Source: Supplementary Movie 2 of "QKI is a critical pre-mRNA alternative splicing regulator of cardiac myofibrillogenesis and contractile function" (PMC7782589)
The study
The authors use CRISPR/Cas9 aimed at exon 3 of QKI, which encodes an RNA-binding protein, to make human embryonic stem cell (hESC) lines lacking QKI. They differentiate these and the parental cells into cardiomyocytes as a flat sheet, using a small-molecule protocol (CHIR-99021, then IWP-2), and compare the two.

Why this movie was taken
It belongs to a set filming the spontaneous activity of living cardiomyocyte sheets at Day 15 and Day 30 of differentiation, from control H1 cells and from two QKI-deficient clones made from H1 (H1-7 and H1-8). This one is clone H1-7 at Day 15. It is a single greyscale view, apparently transmitted light, with no fluorescent marker described; the black bands above and below are only the video border. No clock or scale bar is visible in the frames supplied, and frame interval, duration and magnification are not stated. About half of the frames are repeats. The paper does not say what the paler area at left is.

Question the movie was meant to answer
Does this sheet move spontaneously at Day 15, and if so, how large is the movement and how is it distributed across the field and over time?

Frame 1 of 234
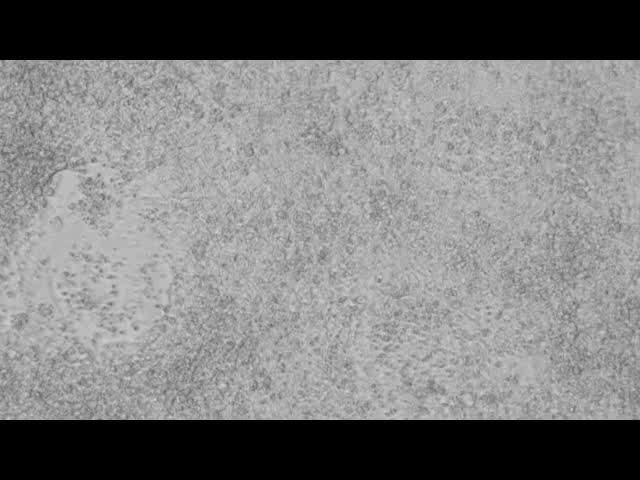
This culture is a dense sheet of hESC-derived cells from QKI-deficient clone H1-7, fifteen days into cardiac differentiation. CHIR-99021 activates Wnt signalling to drive the cells toward mesoderm, and IWP-2 then blocks it to favour cardiac fate. In normal cultures made this way, spontaneous beating usually begins before this age. Pacemaker-like cells depolarise, gap junctions spread the action potential, calcium enters and triggers further release from the sarcoplasmic reticulum, and sarcomeres shorten and pull on their neighbours through adherens junctions. QKI binds RNA and regulates splicing, including, in other work, of muscle transcripts, so its loss could weaken the contractile machinery while leaving the cells alive; the movie tests whether this sheet still moves.

The cells have survived and packed into a nearly continuous layer, uneven in thickness, with denser, darker patches where they probably pile up. At left the layer gives way to a paler area holding scattered small dark bodies, perhaps rounded cells or debris over a thin or cell-poor patch, though fluid beneath a lifted sheet is also possible. Its edge should make tissue displacement easy to see. Without labels, cardiac identity and sarcomeres cannot be judged, and one still cannot tell a resting sheet from a contracted one.

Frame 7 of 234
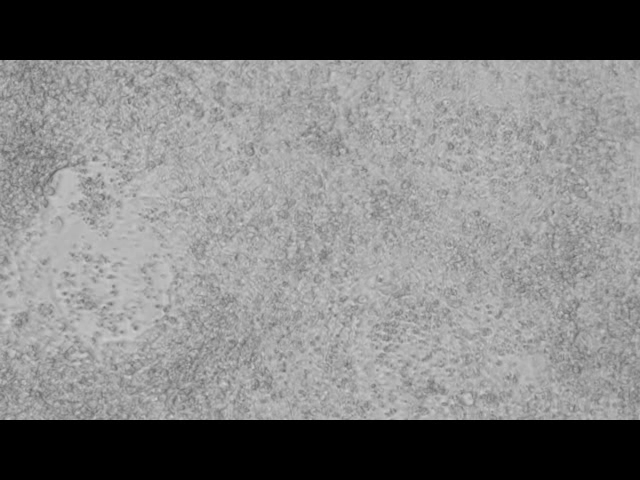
The sheet begins to beat, weakly and unevenly. From frame 2 most of the dense tissue is displaced together by roughly a tenth to a quarter of a cell width, and it holds or slowly extends that displacement to frame 7. Tissue beyond the middle of the sheet shrinks in area by about 1.6%, so sarcomeres there are probably shortening, and neighbouring cells are drawn along through their adherens junctions. The strip of sheet bordering the paler area is instead stretched by about 1.5%, as expected of cells pulled before they shorten themselves.

The small bodies inside the paler area, and a few patches of cells within the sheet, do not move while the tissue around them does. That rules out a shift of the dish or camera. The still patches are probably tightly attached to the dish or poor in contractile cells.

Movement needs firing, calcium release and sarcomeres able to pull, so all three must work in at least some cells without QKI. How much force they make cannot be read here, because the resistance of the dish and of the passive cells is unknown.

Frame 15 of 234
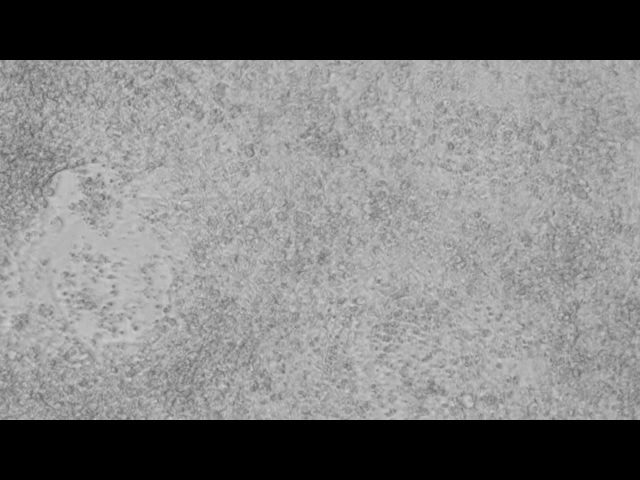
The contracting region changes over in this interval, so different parts of the sheet shorten at different moments of one beat. Up to frame 10 the early pull spreads to tissue in the lower part of the sheet, beside a cluster of dark cells that stays still, and the area there shrinks by about 2%. The strip bordering the paler area is stretched further, to about 2.7%. At frame 13 this strip and the tissue next to it swing back the other way, and by frame 15 the central sheet has followed in the largest single step so far.

Between the paler area and the middle of the sheet, cells now draw together, losing about 1.5% of their area, while the early zone beyond the middle is re-extended. The changed margin of the paler area is part of this movement.

One likely explanation is that excitation or force development reaches some regions late, so early cells stretch their neighbours and are then pulled back by them. Regions too weak to resist an early pull would look similar. Calcium imaging would separate delayed firing from a delayed mechanical response.

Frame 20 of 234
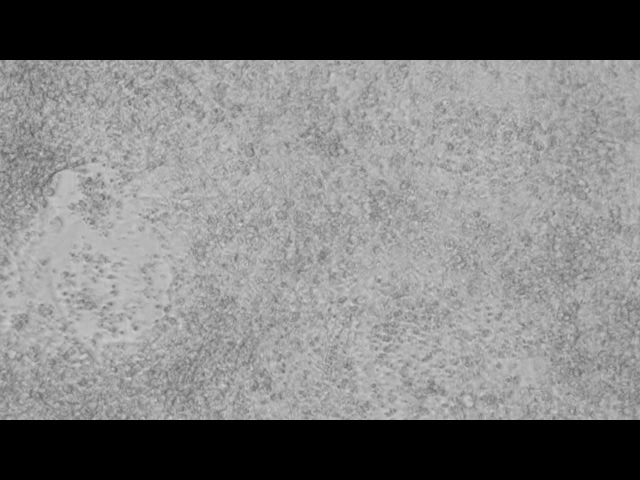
The late-shortening cells reach their peak and begin to relax. Around frame 18 the tissue between the paler area and the middle of the sheet has lost about 2% of its area, and a neighbouring zone in the upper sheet about 2.6%. The far side of the sheet completes its swing only now, a few frames after the tissue beside the paler area. By frame 20 average displacement has fallen by nearly half. The dense tissue around the small pale gap on the far side moves most, about a third of a cell width from rest, and is already on its way back.

Shortening followed by a return across many neighbouring cells is what a contraction and its relaxation should look like. It fits calcium being cleared from the cytosol, sarcomeres letting go, and stretched junctions and matrix restoring the sheet's length. The small bodies in the paler area stay where they were, so that patch is neither contracting nor being dragged.

The lag across the field could reflect slow conduction, or passive tissue taking up the pull before passing it on.

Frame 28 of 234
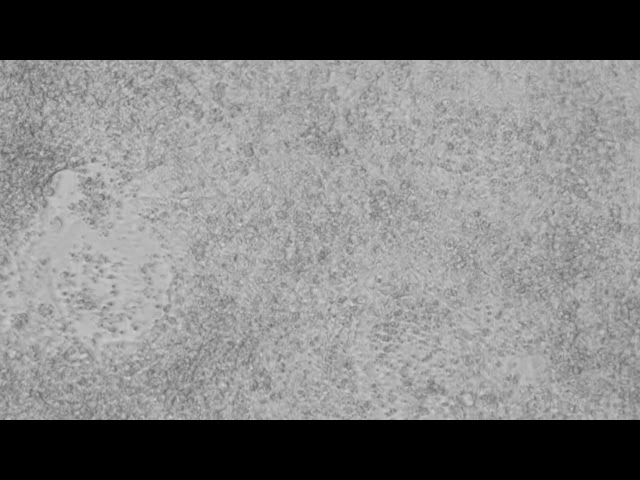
The sheet finishes relaxing and rests between beats. Average displacement falls from just over half a pixel to a tenth by frame 25, and the dense tissue around the small pale gap, which was carried furthest, returns to the position it held in the opening frame. The shortened zones re-extend and the stretched strip beside the paler area slackens, so this beat leaves no lasting tightening.

The return to one resting shape means that cells remain joined to each other and to the dish, and that sarcomeres release when calcium is removed. Relaxation takes several frames, whereas the swing at frames 13 to 15 was abrupt. That fits contraction rising faster than it decays, although repeated frames make both look stepwise.

The pause is short. By frame 28 the tissue around the small pale gap has moved slightly again, in the same direction as at the start of the first beat, while most of the sheet is still at rest. The next contraction is probably starting there or just beyond the field.

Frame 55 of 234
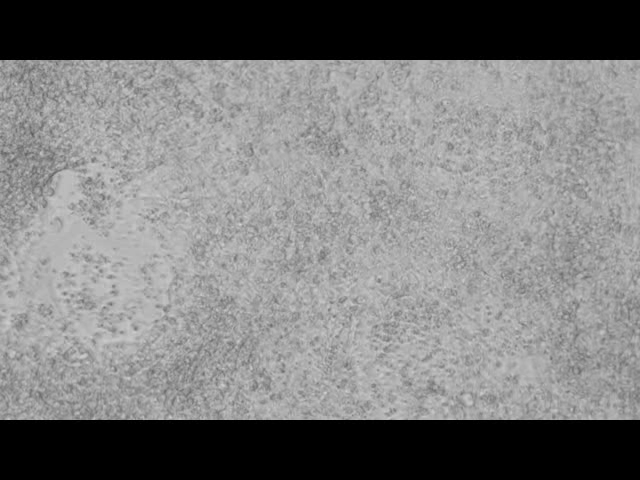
The sheet completes a second beat that repeats the first in order and size. Most tissue is displaced from about frame 31, with shortening beyond the middle of the sheet by frame 35 and in the lower sheet by frame 36. The strip bordering the paler area switches direction at frame 41, the central sheet follows by frame 44, and the far side peaks at 44 to 47. Relaxation is nearly complete by frame 52, and frame 55 is again at rest.

The changeovers at frames 15 and 44 are about 29 frames apart. The same regions lead and lag each time, so the uneven pattern is probably built into the tissue, through where contractile cells lie, how well they couple and how firmly they are anchored, and does not come from chance twitches of separate cells.

The whole moving field shares the rhythm, which suggests one pacemaker drives it, or that several are locked together through gap junctions. The movement stays small, about a quarter of a cell width from one extreme to the other in typical tissue. Weak sarcomeres, few cardiomyocytes or stiff attachment could each limit it.

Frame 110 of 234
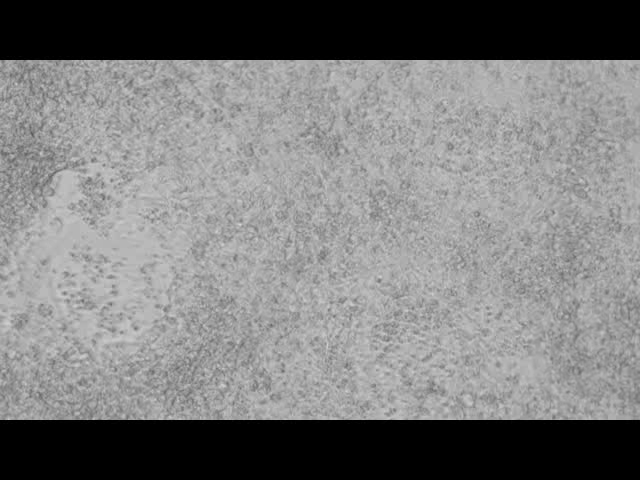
The sheet beats twice more, with the same two-stage pattern. The third beat displaces most tissue by frame 60, switches direction beside the paler area at 68 and in the upper and far sheet by 73, and is nearly relaxed by 81. The fourth starts around frames 86 to 89, switches at 97 to 99 with the far side peaking near 102, and is over by about 110. Frames 83 and 110 both catch the sheet close to rest, which is why its landmarks match so well between them.

In each beat the zone beyond the middle shortens first, by 1.6 to 1.8%, and the tissue between the paler area and the middle shortens last, by a little over 2%. The early zone is stretched back while the late one contracts, so part of the work goes into lengthening neighbouring muscle.

The regular rhythm shows that pacemaking and calcium cycling continue without QKI, at least in the cells driving it. If playback is near 30 frames per second the sheet beats about once a second, but the true rate is unknown.

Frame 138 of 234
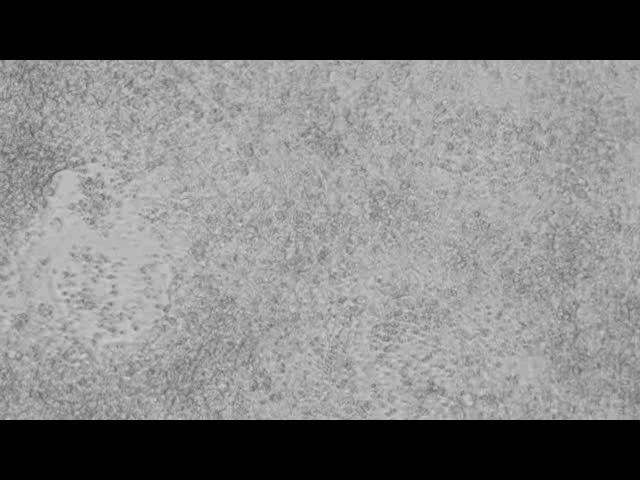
The sheet gives a fifth beat and comes back to rest. Tissue is pulled from about frames 112 to 115, and shortening beyond the middle of the sheet peaks near 118. The strip beside the paler area swings back at 123, the central sheet follows at 125, and the upper sheet and far side follow by 128. Relaxation brings the field almost back to its resting shape at 138.

The size is unchanged from the first beats, with the late central zone again losing about 2.3% of its area, so nothing here suggests fatigue or recruitment of more cells. The small bodies in the paler area and a cluster of dark cells within the sheet remain fixed throughout, even though tissue close to them moves. Such still islands probably anchor the layer and split the pull, which would help make the motion uneven.

Stillness in an island could come from absent sarcomeres, failed calcium release or strong attachment. Calcium imaging combined with sarcomere staining could tell these apart.

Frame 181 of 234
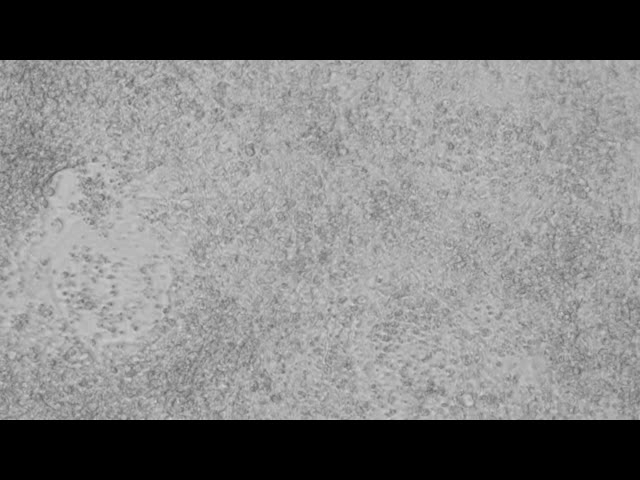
The sheet completes a sixth beat and is partway through a seventh at frame 181. The sixth begins around frames 141 to 144, swings over beside the paler area at 151 and across the centre and far side at 154, and relaxes by about 165. The seventh starts near 170, and at frame 180 the strip beside the paler area has already reversed while the upper tissue beyond the paler area and most of the far side have not. Frame 181 therefore catches the sheet with its regions out of step.

Beats still come about 28 frames apart and keep their size, so the pacemaker is steady over this stretch. The lag between regions also persists, with the tissue bordering the paler area leading and the far side following by a few frames.

A stable lag fits fixed differences in conduction, calcium handling or stiffness better than independent groups of cells drifting past one another, which should change their timing from beat to beat. Which of these differences QKI loss produces cannot be read from movement alone.

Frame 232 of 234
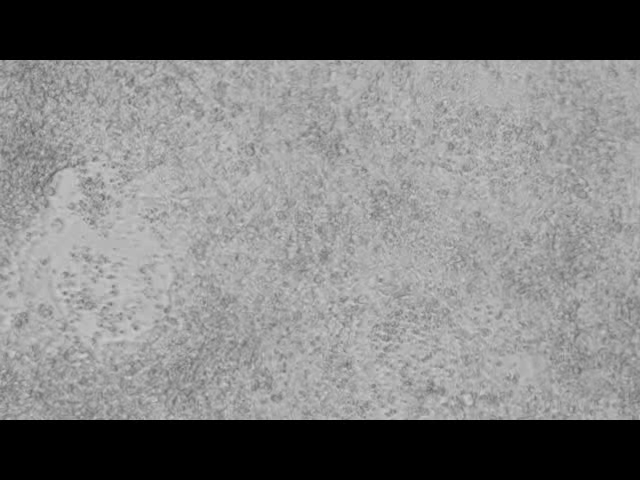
The sheet keeps beating to the end of the movie. The seventh beat's swing reaches the centre and far side at frame 183 and relaxes by about 193. The eighth starts at 196 to 198, swings over at 206 to 212 and relaxes by about 219. A ninth begins near 225, so frame 232 catches tissue that is still being pulled, with the early zones shortening and the changeover yet to come.

Average displacement at the peaks is as large as in the first beats, so the sheet neither tires nor strengthens. Softening of the fine texture in the moving tissue partly follows the beat and is much weaker in the paler area, so at least part of it accompanies real movement.

At Day 15 this clone has a regular, shared rhythm with small, uneven contractions and a few still islands. Working pacemakers with weak or poorly aligned sarcomeres would explain it, as would patchy cardiomyocyte content or slow conduction between regions. Calcium imaging and sarcomere staining alongside matched controls would help separate these.

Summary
This QKI-deficient sheet beats spontaneously, weakly and regularly, throughout the movie. Eight beats complete their main swing, near frames 15, 44, 73, 99, 126, 154, 183 and 210, and a ninth has begun by frame 225. Each has two stages. Tissue beyond the middle of the sheet and in its lower part shortens first, by about 2% in area, and stretches the strip beside the paler area. That strip then swings back, and cells between the paler area and the middle shorten by a little over 2% while the early zone is re-extended. The sheet then relaxes to the same resting shape, with no tear or lasting tightening.

The movement belongs to the tissue, because the small bodies in the paler area and a few islands within the sheet stay fixed while their surroundings move in different directions. Regular firing, calcium release and some working sarcomeres must therefore survive in at least part of this culture.

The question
Yes, the sheet moves at Day 15. Typical tissue travels about a quarter of a cell width between extremes, and the most mobile corner, around the small pale gap, about half. Roughly four fifths of the field moves clearly, while the paler area and a few islands barely move. Beats recur about every 28 frames with little change in size. Regions share this rhythm but not its timing, since tissue beside the paler area changes direction a few frames before the far side. The rate in seconds is unknown.

In the H1 control at Day 15, tissue across the field makes one large excursion per beat, 40 to 70 pixels against 2 to 5 here. That is more than ten times larger if the magnifications match. The other clone, H1-8, also shows small two-stage motion with still areas. Weak, uneven beating thus appears in both clones, though one field of each cannot show how variable it is.

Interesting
First, rhythm survives while movement is small. I am confident of both, but not of the cause. In adult mouse hearts, QKI loss disrupts sarcomeres and alters splicing of sarcomere and calcium-handling genes (PMC10202634), and QKI-deficient hESC cultures also show lower mitochondrial respiration by day 15 (PMC9122611). Weak sarcomeres, small calcium transients, poor energy supply or few cardiomyocytes could each contribute. Calcium imaging with traction force, troponin counts and QKI re-expression would separate them.

Second, regions shorten in turn and stretch each other, which wastes force. Confidence in the pattern is high, because it repeats in every beat. Even in other stem-cell-derived cardiac sheets, contraction can start at several sites although excitation crosses in one direction (PMC7511828), so this does not prove a conduction fault. Voltage or calcium mapping beside the motion would show whether firing or force is late.

Third, the still islands and paler area may anchor the sheet and limit its movement. The paler area's fixed bodies make a loosely lifted sheet less likely and a cell-poor, attached patch more likely. Nuclear, troponin and adhesion staining of the same field would test this, as would comparing movement near and far from such patches in several cultures.

